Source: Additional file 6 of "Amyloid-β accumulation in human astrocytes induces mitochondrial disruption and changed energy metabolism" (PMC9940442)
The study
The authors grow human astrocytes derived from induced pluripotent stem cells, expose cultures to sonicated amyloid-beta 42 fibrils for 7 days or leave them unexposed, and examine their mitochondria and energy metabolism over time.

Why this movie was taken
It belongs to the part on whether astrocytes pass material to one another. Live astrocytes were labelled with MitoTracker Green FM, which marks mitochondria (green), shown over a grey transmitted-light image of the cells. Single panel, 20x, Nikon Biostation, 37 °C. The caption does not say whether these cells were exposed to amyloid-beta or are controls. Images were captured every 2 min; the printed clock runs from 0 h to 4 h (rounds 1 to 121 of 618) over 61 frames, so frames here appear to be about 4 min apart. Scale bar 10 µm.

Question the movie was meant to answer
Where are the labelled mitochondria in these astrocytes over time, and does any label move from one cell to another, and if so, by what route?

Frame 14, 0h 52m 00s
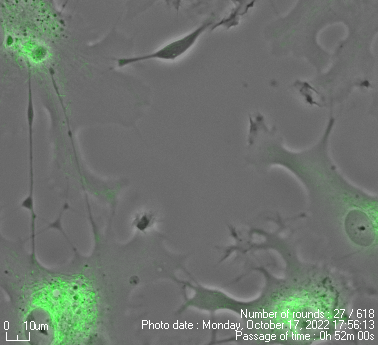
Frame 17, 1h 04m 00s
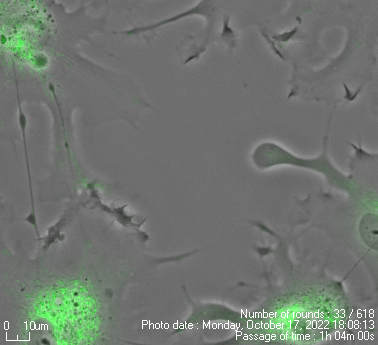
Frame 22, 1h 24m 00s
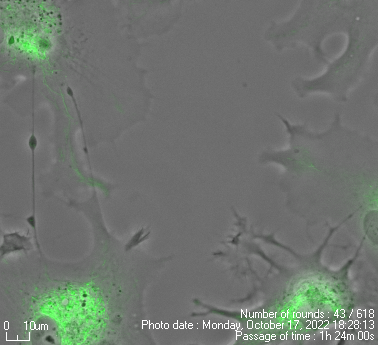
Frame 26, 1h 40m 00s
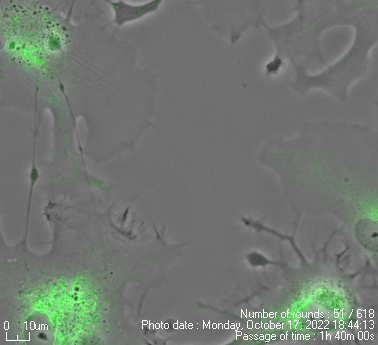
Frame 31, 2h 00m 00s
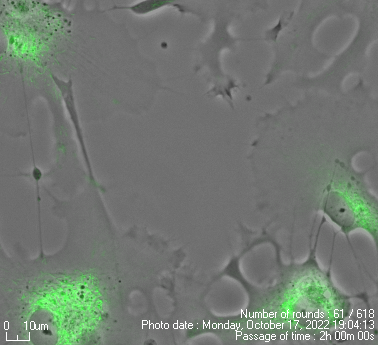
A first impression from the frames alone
A packet of labelled mitochondria condenses on a thin strand, slides along it and ends inside the neighbour's outline. Seen: labelled pieces that trailed back toward the upper-left cell condense into one swelling by 1h. It slides toward the lower-left cell, mainly from 1h12m to 1h40m, pauses until about 2h, and enters that cell's process by 2h20m. The curled label then lies deeper in its sheet by 2h36m. Known: mitochondrial transfer through nanotubes has been reported in other cells. Inference: this looks like astrocyte-to-astrocyte transfer in a packed bolus rather than as single organelles. Donor identity is not proven, because the lower cell's process climbed this strand at 8-28 min and could have left its own mitochondria there. An open channel and engulfment of the swelling are not distinguished.

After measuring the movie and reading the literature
Mitochondria packet slides along strand, origin unclear
In the one case seen, a packet of labelled mitochondria slides down a thin strand into the lower astrocyte's outline, and the paper already shows it as transfer, but the lower cell had first climbed that strand, so which cell the packet came from cannot be told with one dye.

First, what cannot be tested: both cells carry one dye, with no membrane marker or z-stack, so donor, open channel and depth are out of reach. There is one packet, on one strand, in one cell pair.

The first reader's description holds. Labelled pieces on the strand gather into one swelling by about 1 h; it slides from y 124 to 174 between 1h12 and 1h40, stalls until about 2h08, and opens into the lower cell's sheet at 2h12-2h20. Drift does not explain it.

The paper already shows this. Additional file 5 places arrows on the same swelling and calls it transfer from top to bottom cell by nanotube. Its time zero matches 40 min in the movie.

The omitted 40 min matter. At 0-8 min a labelled bead sits on the upper cell's fibre while the lower cell's ruffling lamella climbs the same fibre; they meet at 12 min, and a thick process forms almost to the upper cell. From 1h the strand is thicker below the swelling in 17 of 17 frames, and it thins at a fixed place as the swelling passes. A second swelling on this strand, whose label is traced out of the lower cell and back, shows the same pattern in 10 of 12 frames; a small bead on a thin fibre does so in 4 of 11. That fits a lower-cell process withdrawing.

Other measurements point the other way. In 8 of 8 earlier frames (28-56 min) the strand was thicker above. Traced label rose 24-32% as the packet formed, and the chain reached the upper cell's edge, so import from above is possible. Material draining downward would also thin the strand behind the swelling. A second small labelled bead later travels down the fibre to the lower lamella by 3h04, followed by a dark bead without visible label: downward travel on this strand is not special to mitochondria. Speed does not help; it lies within the spread of ordinary mitochondrial motion in the paper.

I favour a withdrawing process with mixed cargo (40%) over donation by the upper cell (30%) or pure homecoming (20%). Earlier work marked astrocyte donors and acceptors separately, and mitochondria are known to bulge thin nanotubes. Left as new are only the early climb and meeting, in one case. The movie shows mitochondria moving along a strand into a neighbour's outline; it does not by itself show donation.

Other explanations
1) Packed transfer from the upper cell, the paper's reading, about 30%. For: label reaches the upper cell's edge at f6-14 and the y 90-110 band goes 137 to 497 (f4-12); label rises 24-32%; strand thicker above in f8-15; a small labelled bead later runs from y 93 (f36) to 169 (f47) and meets the lower lamella. Against: the lower process climbed first; no membrane marker; no opening seen.
2) Wholly the lower cell's own mitochondria returning, about 20%. For: the lower swelling goes out and back. Against: a labelled bead was already on the upper fibre, apart from the lamella tip, at f1-3.
3) Packet only above or below the lower sheet, or loaded through the labelled side branch at f28-33, about 10% together. The branch raises the windowed sum to 1317 at f29, back to 855 at f33: no lasting gain.
4) Drift, focus or colour artefact: rejected. Dark swelling and green move together for about 50 px; null green beside the small bead is 0-17 against 95-226.
Speed does not decide: about 0.013 um/s lies below the means plotted in Additional file 2 (roughly 0.05-0.08 um/s) but inside their spread.

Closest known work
Nearest: PMC9940442 (source; opened in passages), same event and movie, called nanotube transfer. What is left: the earlier climb, the early bead, the changing thickness and the out-and-back swelling, in one case.
PMC5719970 (opened in passages): human astrocytes pass mitochondria by contact and nanotubes, with RFP-marked cells to assign donor and acceptor and latrunculin B to block. Same claim, better donor test, alpha-synuclein model; no live packet on a strand first climbed by the acceptor in passages read.
PMC6341166 (opened in passages): mitochondria run along neuronal-cell nanotubes and bulge the tube; tubes can be open. Differs: about 0.1 um tubes, separate puncta.
PMC9806176 (opened in passages): mitochondria and microtubules in urothelial nanotubes.
PMC13599109, PMC13578765, PMC8282675: abstracts in search only; nanotube transfer involving astroglia or astrocytes and tumour cells.

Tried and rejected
My earlier statement that strand label was constant from f5 is withdrawn: the wider traced sums rise 24-32%. Slow speed as evidence against motor transport is withdrawn. Darkest-spot tracking used only for f15-35, with f17 re-tracked in a check. A check box sums not used (neighbouring processes). Path tracing at f1-4 mixes two strands and above y 90 after f24 follows the wrong path, so those sums are not used, apart from the y 90-110 trend, where f4 is itself a mixed-path value. Bead tracking in a check is lost from f48. The right-hand strand as another control gave mixed signs and poor tracing, so it is uninformative. A check was a wrong paper id.

